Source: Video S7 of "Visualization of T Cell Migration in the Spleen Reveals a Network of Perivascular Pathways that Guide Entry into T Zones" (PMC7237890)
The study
The authors image the exposed spleen of living, anaesthetised mice by two-photon microscopy to learn how circulating T cells move between splenic compartments and which molecules are involved.

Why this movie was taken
It is part of the test of two adhesion molecules, the integrins LFA-1 and VLA-4, using blocking antibodies (anti-αL and anti-α4). Hosts are hCD2-DsRed mice, whose own T cells are red; transferred GFP+ T cells are green (yellow where the signals overlap). There are two sequences, one after the other. In the first, cells were transferred 2 h before the antibodies and imaged about 2 h after them; in the second, cells were transferred 2 h after the antibodies. The T zone is labelled; white lines probably outline T-cell tracks ("PT-tracks") connected to it. Drawn trajectories, when shown, are cyan for cells moving toward the T zone and purple for cells moving away. Images are z-projections; the clock is min:sec and probably restarts for the second sequence. Scale bar length is not stated. There is no untreated control in the movie.

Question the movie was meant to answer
With LFA-1 and VLA-4 blocked, where are the transferred T cells found, and how do they move?

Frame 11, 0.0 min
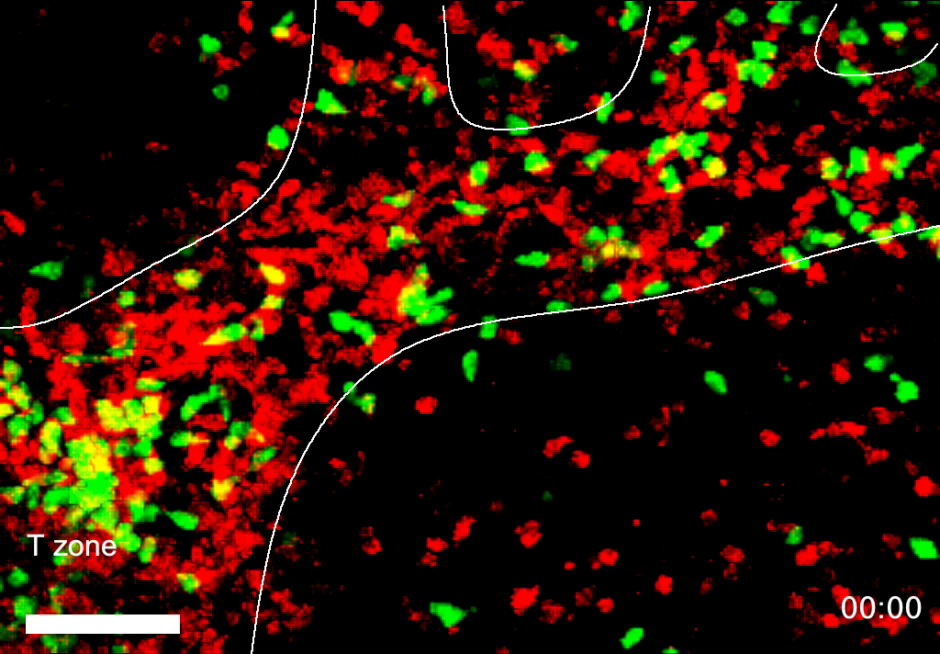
The splenic white pulp holds circulating T cells in a T zone, which continues here into a broad, branching corridor, the outlined PT-track, packed with the host's DsRed+ T cells. Blood-borne T cells are released into the open circulation of the marginal zone and red pulp and must crawl into the white pulp. From other work, stromal cells and CCR7 ligands guide this migration, while LFA-1 binds ICAM-1 and VLA-4 binds VCAM-1 or fibronectin. The experiment asks whether T cells need these integrins to enter, to stay, or to move once inside.

This is presumably the first sequence, in which the transferred cells had two hours with working integrins before the antibodies. Many GFP+ cells lie inside the track and T zone, with a dense group deep in the T zone; overlap with DsRed there probably reflects cells stacked in depth. Fewer GFP+ and DsRed+ cells are scattered outside, probably in red pulp, although follicle or marginal zone cannot be excluded without markers. About two hours of blockade has therefore not emptied the compartment, but these cells may have entered beforehand, so their position does not show integrin-independent entry. Some are elongated, as crawling T cells often are, but one frame cannot establish movement.

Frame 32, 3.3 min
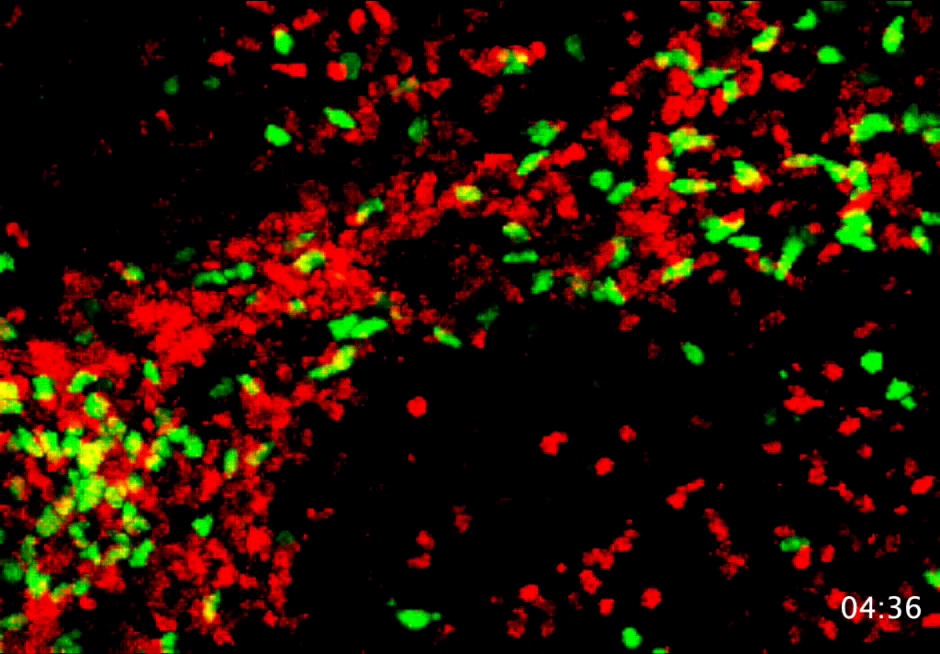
T cells inside the T zone and PT-track keep crawling with the blocking antibodies present, so their motility there does not seem to depend strictly on LFA-1 or VLA-4. Over four and a half minutes by the clock, GFP+ cells change shape and neighbours. A tight group at the track's bend comes apart into separate, elongated cells, and the dense T-zone group loosens, although a small focus shift could contribute. The host DsRed+ cells, exposed to the same antibodies, rearrange too.

Most GFP+ cells outside the track barely move, so the changes inside are not simply tissue drift. One that starts just outside the inner bend is an exception: it covers nearly two cell lengths and reaches the drawn border. In lymph nodes, T cells crawl largely by actin-driven shape change and friction against a confining stromal network, with chemokine guidance; probably the same happens here. The outside cells' slowness need not come from the blockade, because T cells in unblocked red pulp are also largely immotile (PMC13721799). The compartment stays populated, with no clear net flow toward or away from the T zone yet.

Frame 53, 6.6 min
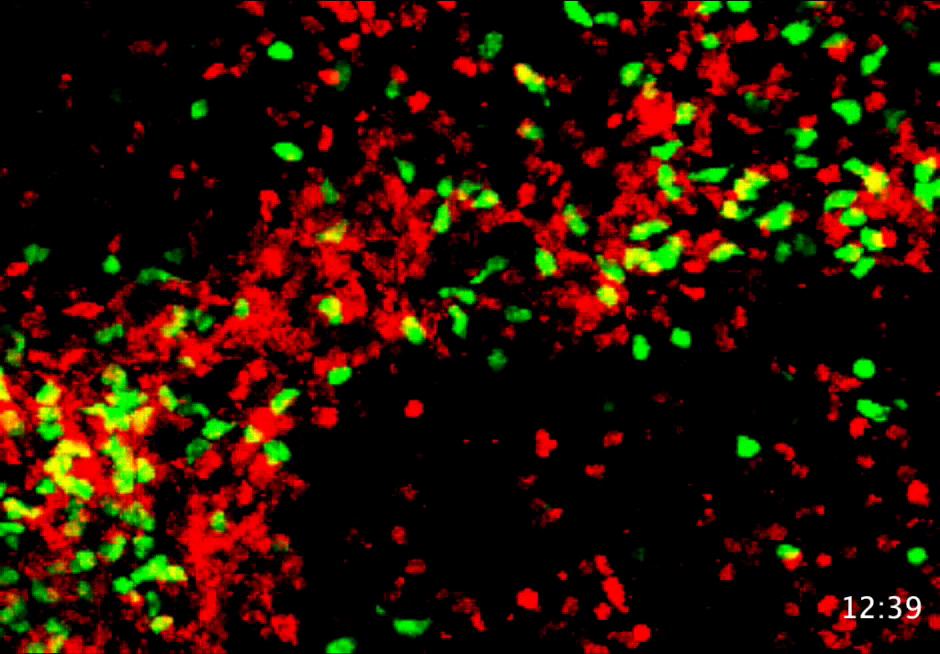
T cells in the PT-track now drift clearly toward the T zone, so LFA-1 and VLA-4 blockade leaves them both motile and directed. Over eight clock minutes, about four times as many short GFP+ paths in the track run inward as outward (27 against 6 of 62, counting shifts over half a cell), after allowing for slight tissue drift. The main stream is at the inner bend, where elongated GFP+ cells line up nose to tail along the border and crawl round it toward the T zone until the file breaks up. Stromal fibres could provide such a path, though none is labelled. The cell that had reached the border from outside now sits just inside it.

In the T zone, GFP+ cells repeatedly form and leave small groups, so the loosening noted earlier was probably ordinary reshuffling. Host DsRed+ cells there frame a gap that stays in one place, probably a vessel such as the central arteriole, but nothing labels it. Outside the track, a round host cell and several GFP+ cells stay almost in place. The T zone remains well populated, consistent with retention that does not require continuous integrin binding, although exchange in both directions could hide behind stable occupancy.

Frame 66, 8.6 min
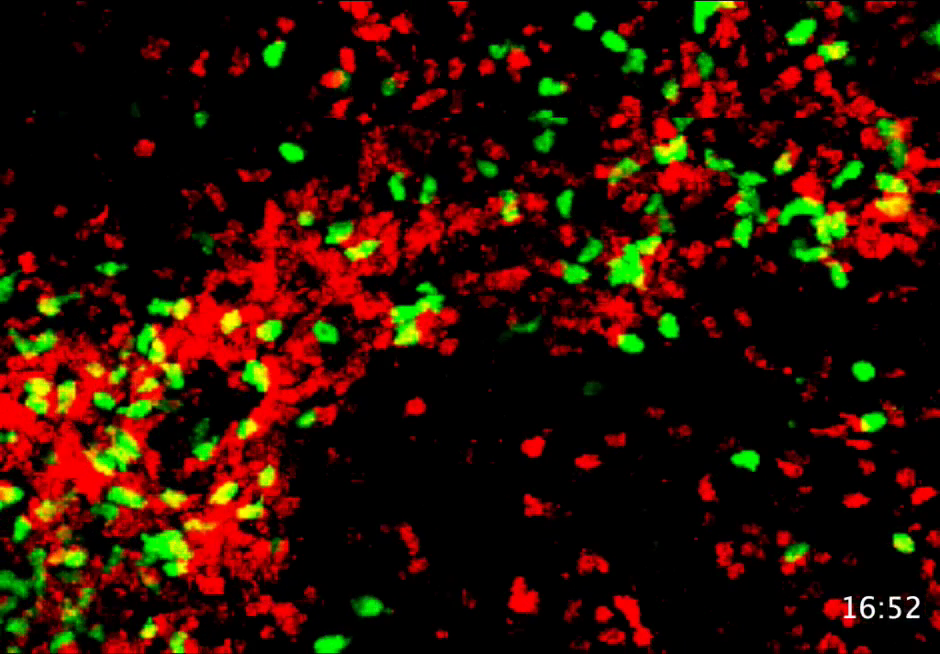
T cells in the T zone keep crawling under LFA-1 and VLA-4 blockade. The dense GFP+ group there first tightens, then spreads into smaller groups over about three clock minutes. GFP+ cells remain throughout the T zone, including along its margin, so this looks like redistribution within the compartment rather than an exit, although cells moving out of the imaged depth could contribute. The cell-poor gap among host DsRed+ cells, partly filled a few minutes ago, opens again in the same place, which favours a fixed structure such as a vessel over chance spacing.

In the track, the inward stream pauses. Several GFP+ cells arrive at the inner bend, bunch there and stay, and across the track inward and outward shifts are about equal (8 and 10 of 42 short paths). The bias therefore comes in bouts. Outside, most cells hold position, but one GFP+ cell creeps more than a cell length toward the T-zone margin, so the earlier contrast in motility is not absolute. The clock reaches 17:15, and the closing image repeats 16:52, so the cells have not arrested.

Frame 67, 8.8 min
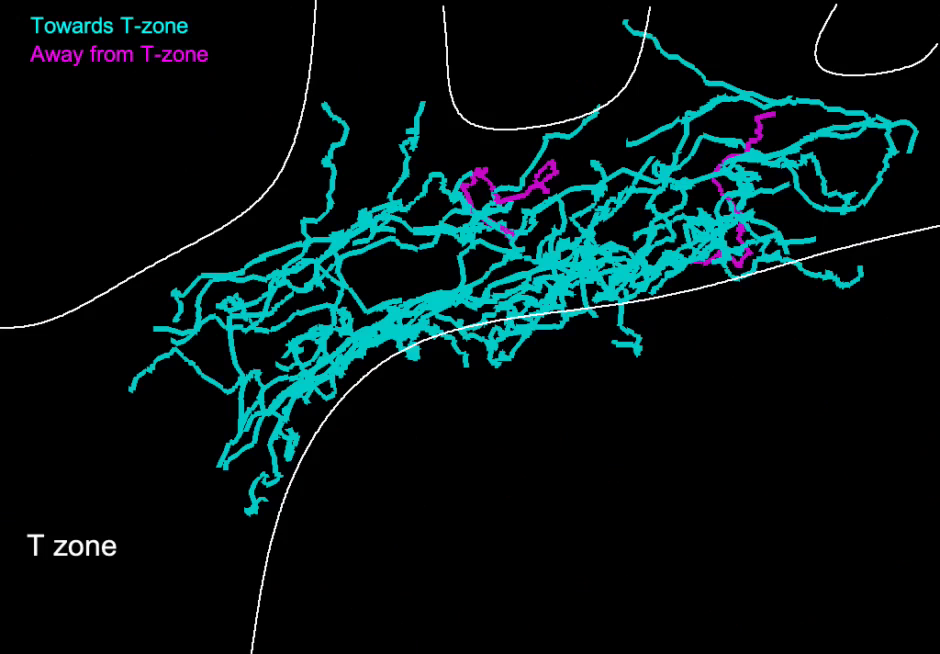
With LFA-1 and VLA-4 blocked, tracked T cells travel along the PT-track overwhelmingly toward the T zone. The drawn trajectories summarise the sequence just shown: dozens are classed as inward and only two or three as outward. The direction agrees with the inward stream seen at the bend, though the drawn ratio is more one-sided than the mixture of short inward and outward shifts visible in the cells themselves.

Individual paths wiggle, loop and double back, yet many bundle along the track's inner border, round the bend and then fan out at the edge of the T zone. That pattern suggests biased crawling along shared routes, probably stromal fibres with CCR7-ligand guidance, though neither is labelled. A few paths classed as inward have stretches outside the outlined border, so the boundary is not absolute.

Directional migration within the track therefore seems not to require strong integrin adhesion, assuming the blockade was effective. Entry from the blood remains untested, since these cells may have reached the spleen's tissue before the antibodies. How cells were chosen for tracking is also unstated, so the ratio is not a measured flux.

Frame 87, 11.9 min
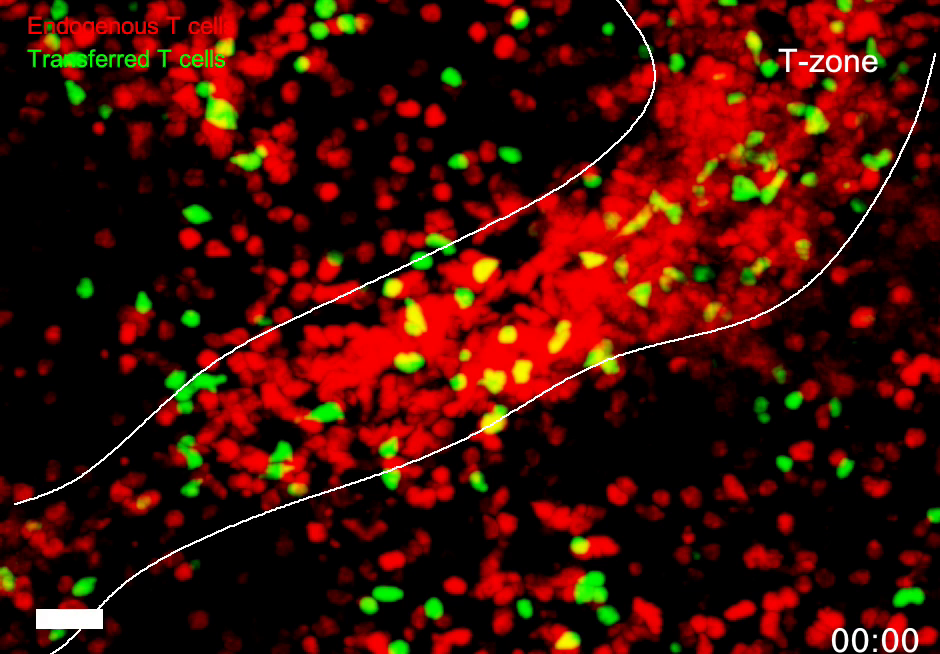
T cells that first met the spleen under LFA-1 and VLA-4 blockade are nevertheless inside the white pulp. In this second sequence, the host received both antibodies two hours before GFP+ transfer, and imaging starts two hours later. GFP+ cells already lie along the PT-track and deep in the T zone among dense host DsRed+ T cells. Because they had no antibody-free period in this host, their position supports entry without full integrin function, which the first sequence could not test. Incomplete blockade remains possible.

Many GFP+ cells are still outside, and others sit at the track's borders, possibly entering, leaving or simply stacked in depth. Host DsRed+ cells are also plentiful outside, more so than in the first field. Blockade could have made entry less efficient, but a different tissue plane or brightness setting could look the same, and without a control neither can be excluded. This is the clock's zero, so direction and motility remain to be seen.

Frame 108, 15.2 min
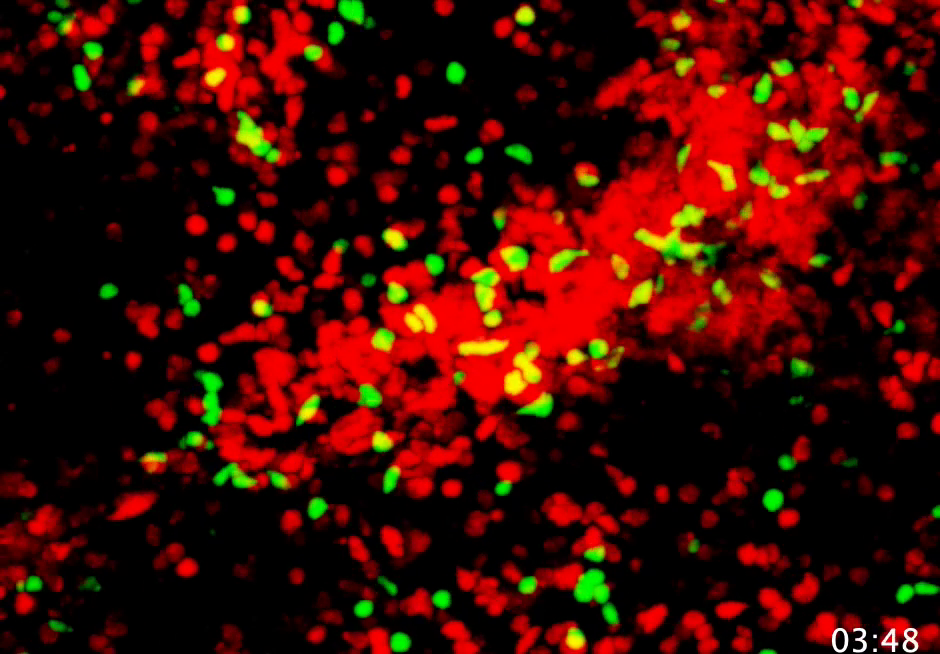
T cells that arrived only after LFA-1 and VLA-4 were blocked are crawling within the white pulp, so reaching it under blockade did not leave them stuck. Over nearly four clock minutes, one GFP+ cell in the outer track advances one to two cell lengths toward the T zone, and another slips inward along the track's border. Progress is uneven: a bright pair stays nearly in place, while a nearby cell edges the other way. This is compatible with the biased but wandering paths of the first sequence, though too few cells can be followed to establish a bias.

In the T zone, GFP+ cells regroup and stretch beside a newly visible gap among host DsRed+ cells, perhaps a vessel or a small depth shift. Outside, one cluster holds position while some cells creep about a cell length, so slow movement there is not universal. Probably chemokine-guided, confinement-assisted crawling continues, but no border crossing is clear enough to demonstrate entry directly.

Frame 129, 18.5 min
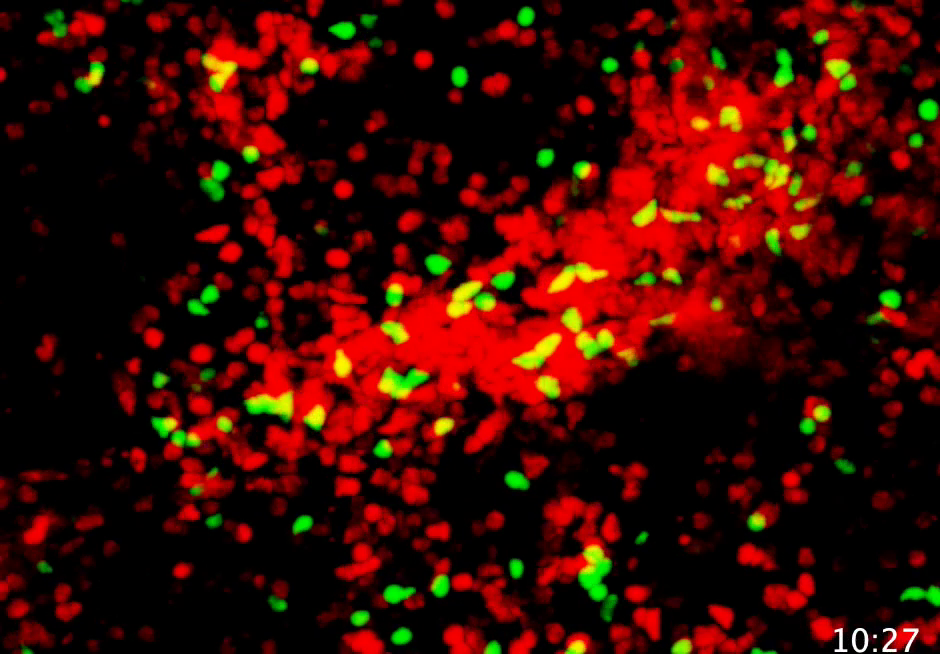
A T cell that arrived after LFA-1 and VLA-4 blockade now crosses the drawn side border into the PT-track. Over about six and a half clock minutes, this GFP+ cell elongates and crawls from just outside the outline to about one cell length inside, passing a GFP+ neighbour that stays put, so tissue drift cannot explain it. It is a single crossing of a hand-drawn line in a depth projection, but it shows that entry from the side is possible in a treated animal.

At the track's outer end, GFP+ cells first bunch up, then string out in a line into the dense host DsRed+ cells, several becoming elongated. Others lag at the tip, so progress is staggered. This advance is local: over the whole track, slightly more short paths run outward than inward (13 against 8 of 50), so no overall stream toward the T zone is evident. The bright group near the bend also separates into elongated cells. Just outside, a round GFP+ cell and a cluster farther away hardly move. Shared stromal routes and CCR7 guidance probably contribute.

In the T zone, GFP+ cells keep regrouping. The gap I thought might be a vessel has disappeared, favouring cell rearrangement or a depth shift, which could also explain the T zone's partial dimming.

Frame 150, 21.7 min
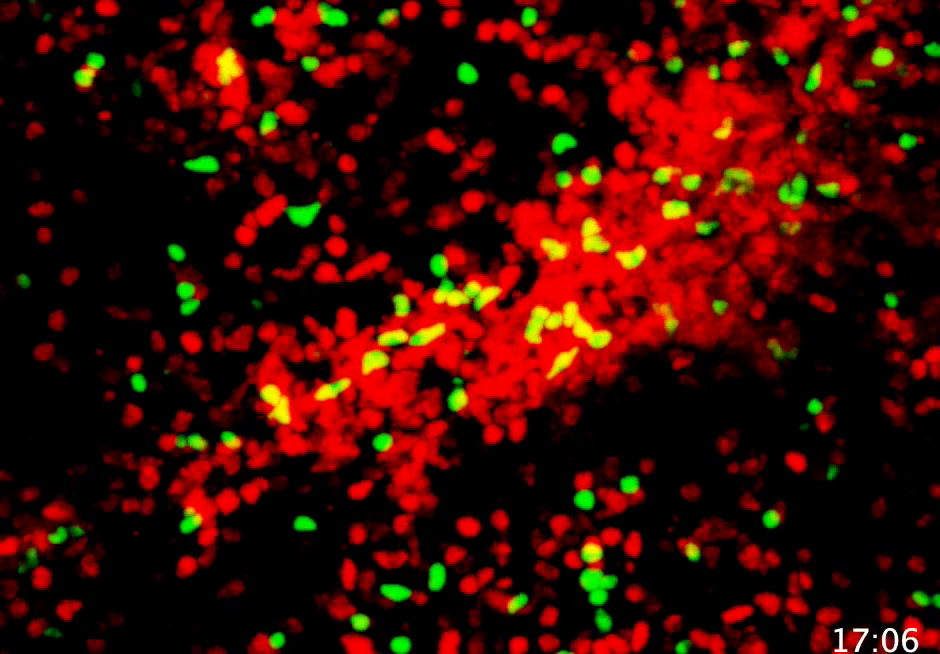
T cells under LFA-1 and VLA-4 blockade keep moving inward along the outer PT-track, but slowly and in single file. Over about six and a half clock minutes, the GFP+ group at the outer end resolves into elongated cells that advance a few cell lengths at most. The cells ahead move less, closing up behind a group that stays beside the track's border, and a few new cells occupy the outer end. Their shared alignment suggests a common guiding route, probably stromal fibres, with cell crowding perhaps slowing those behind. Inward shifts now outnumber outward ones, chiefly near the bend (10 against 3 of 25 short paths), but too few for a firm bias.

The GFP+ cell that crossed the side border crawls on, to two or more cell lengths inside, and is now among dense host DsRed+ cells. Its neighbour at the border still has not moved. Entry under blockade is thus seen for one cell, although how often it happens cannot be told.

The deeper T zone shows fewer bright GFP+ cells after an elongated cluster formed and broke up; movement out of the imaged depth could explain this as well as departure. Outside, the familiar cluster and some single cells barely move, so the file's advance is not tissue drift.

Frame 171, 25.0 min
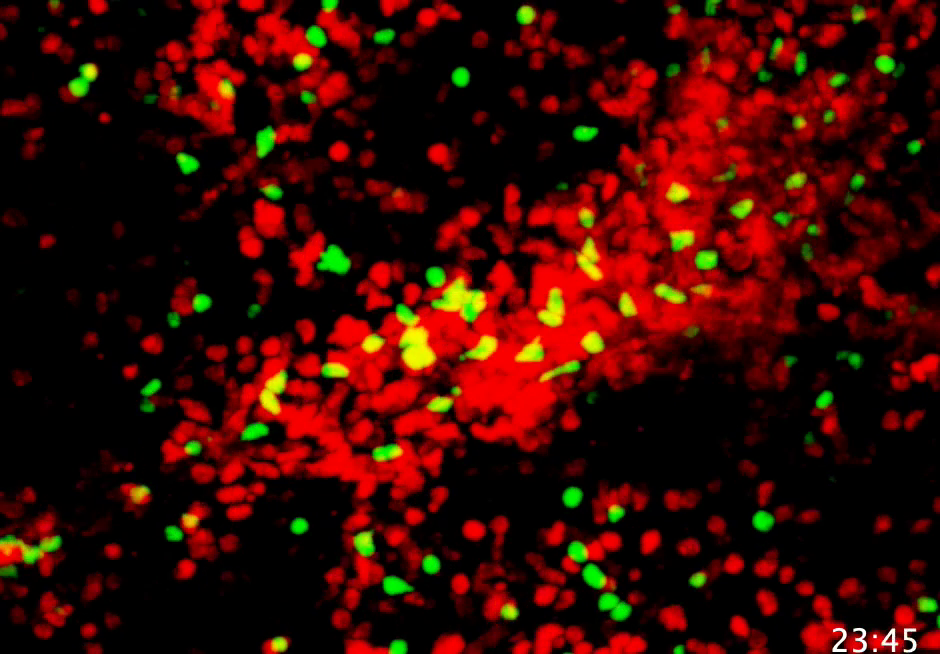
T cells under LFA-1 and VLA-4 blockade bunch up in the track rather than advancing steadily: the single file collapses into two clumps, one at the border and one just behind it. The rear clump forms, stretches toward the front one, then settles back with little net progress. Around the clumps and the bend, more short GFP+ paths now run outward than inward (13 against 6 of 34), reversing the weak inward drift of the previous minutes. Crowding where routes converge, or local contacts with stroma or dendritic cells, could cause the stop-and-go; neither is labelled.

The track's border looks permeable in both directions. One GFP+ cell appears to leave the dense host DsRed+ cells near the bend, crawl outward alongside the track and return to the border clump, though its identity in that clump is uncertain. The cell that entered earlier from the opposite side stays inside, so its crossing was not a brief excursion. An irregular GFP+ cell outside creeps two to three cell lengths toward the track, while nearby round cells barely shift. GFP+ cells remain spread through the T zone, which weakens the earlier hint of departure.

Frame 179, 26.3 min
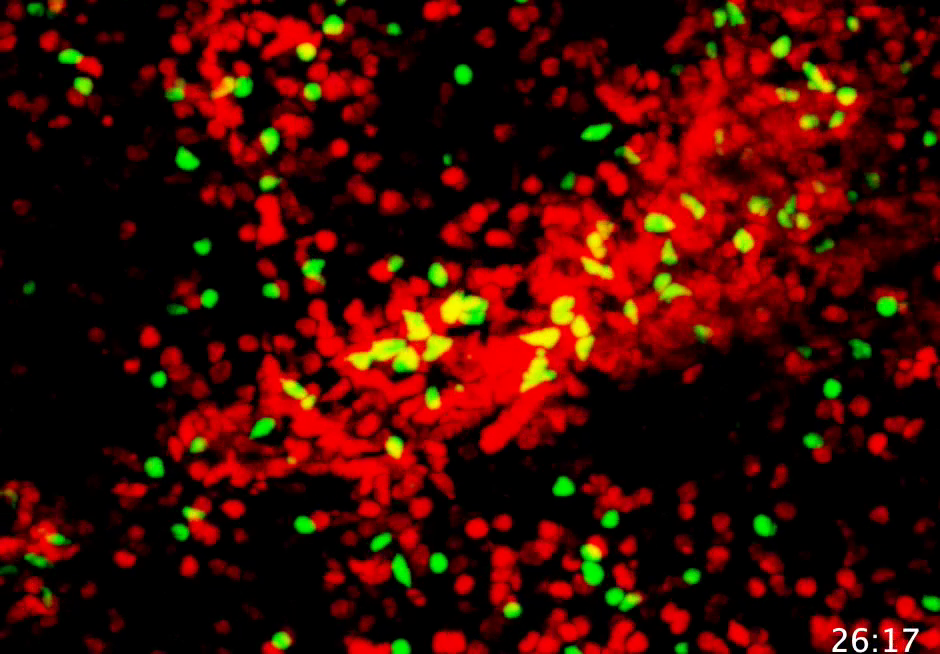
T cells under LFA-1 and VLA-4 blockade close up into a queue in the track, showing that the clumps are temporary crowding rather than arrest. Over two and a half clock minutes, two GFP+ cells trailing the rear clump catch up and join it; the clump then stretches into an elongated chain aligned with the track. The border clump ahead stays compact. Probably several cells share a narrow stromal route, with those in front setting the pace.

At the bend, GFP+ cells lengthen and gather along the inner border, where host DsRed+ cells look similarly drawn out, suggesting a route both populations use.

Outside, the irregular GFP+ cell that had approached the track separates into two overlapping cells; one drops from view and the other shifts sideways about a cell length, so that approach did not become entry. The cell that entered earlier remains inside. GFP+ cells reappear brightly in the deep T zone as the host DsRed+ cells there brighten too, so the earlier thinning was more likely a shift in depth or focus than departure.

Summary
The spleen's open circulation releases T cells outside the white pulp, and they must crawl to the T zone, here through a PT-track also crowded with host DsRed+ T cells. In the first sequence (0–8.6 min; clock to 17:15), GFP+ cells transferred before LFA-1 and VLA-4 blockade crawled throughout the track and T zone. The track cells drifted inward mainly at 3.3–6.6 min, then paused. The trajectories at 8.8 min classed nearly all tracked cells as inward, despite loops and reversals.

In the second (11.9–26.3 min; clock to 26:17), cells transferred after the antibodies were already inside the track and T zone. One GFP+ cell crossed the drawn side border by 18.5 min and stayed inside. Cells advanced locally in a file along the outer track (18.5–21.7 min), bunched by 25.0 min and then closed into an elongated queue.

Many cells outside moved little in both sequences. Actin-driven crawling in a confining stromal network, biased by CCR7 ligands, probably drives the inward movement, though neither stroma nor chemokine was labelled.

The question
The movie answers partly. With both integrins blocked, transferred T cells occupy the PT-track and T zone, with others outside. They remain motile. In the first sequence they travel mainly toward the T zone: 43 short paths inward against 17 outward, plus the drawn trajectories. In the second, local files advance, but short paths over the whole track are balanced (42 against 37), and no trajectories are drawn. Strong integrin adhesion therefore seems dispensable for movement within the track. Entry under blockade is supported by position and by one crossing seen at 15.2–21.7 min, but its frequency is unknown. In one unblocked spleen movie of the same study, made 24 h after transfer, cells in T-cell-dense tissue shifted about 0.8 cell diameter in 3 min, the same as in both blocked sequences, so no slowing is apparent. Depth and timing differ, so entry efficiency cannot be judged, and incomplete blockade remains possible.

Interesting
1. GFP+ cells move in files and queues (3.3–6.6 and 18.5–26.3 min), and host DsRed+ cells at the bend look similarly drawn out. Narrow shared stromal routes could channel both populations and let leading cells set the pace. I am moderately sure of the alignment, but the cause is a guess; elsewhere in spleen T zones, T cells move more directly where collagen is aligned (PMC13721799). Imaging with labelled fibroblastic reticular cells, tracking both populations, would test it.

2. Many T cells outside hold position while neighbours in the track crawl. Blockade is not needed to explain this, because unblocked spleens show the same contrast, and red-pulp T cells there are largely immotile (PMC13721799). Sparse confinement or weak chemokine guidance is more likely. Placing CCR7 ligands outside the track, or tracking CCR7-deficient cells, would separate these.

3. Track borders look permeable: some drawn paths stretch beyond the outline, one second-sequence cell enters from the side (15.2–21.7 min), and another seems to leave and return (25.0 min). T cells may enter or sample along the sides, not only at the outer end. My confidence is moderate for the entering cell, low for the other, because of depth overlap. Three-dimensional tracking with marginal zone and vessel labels would test it.

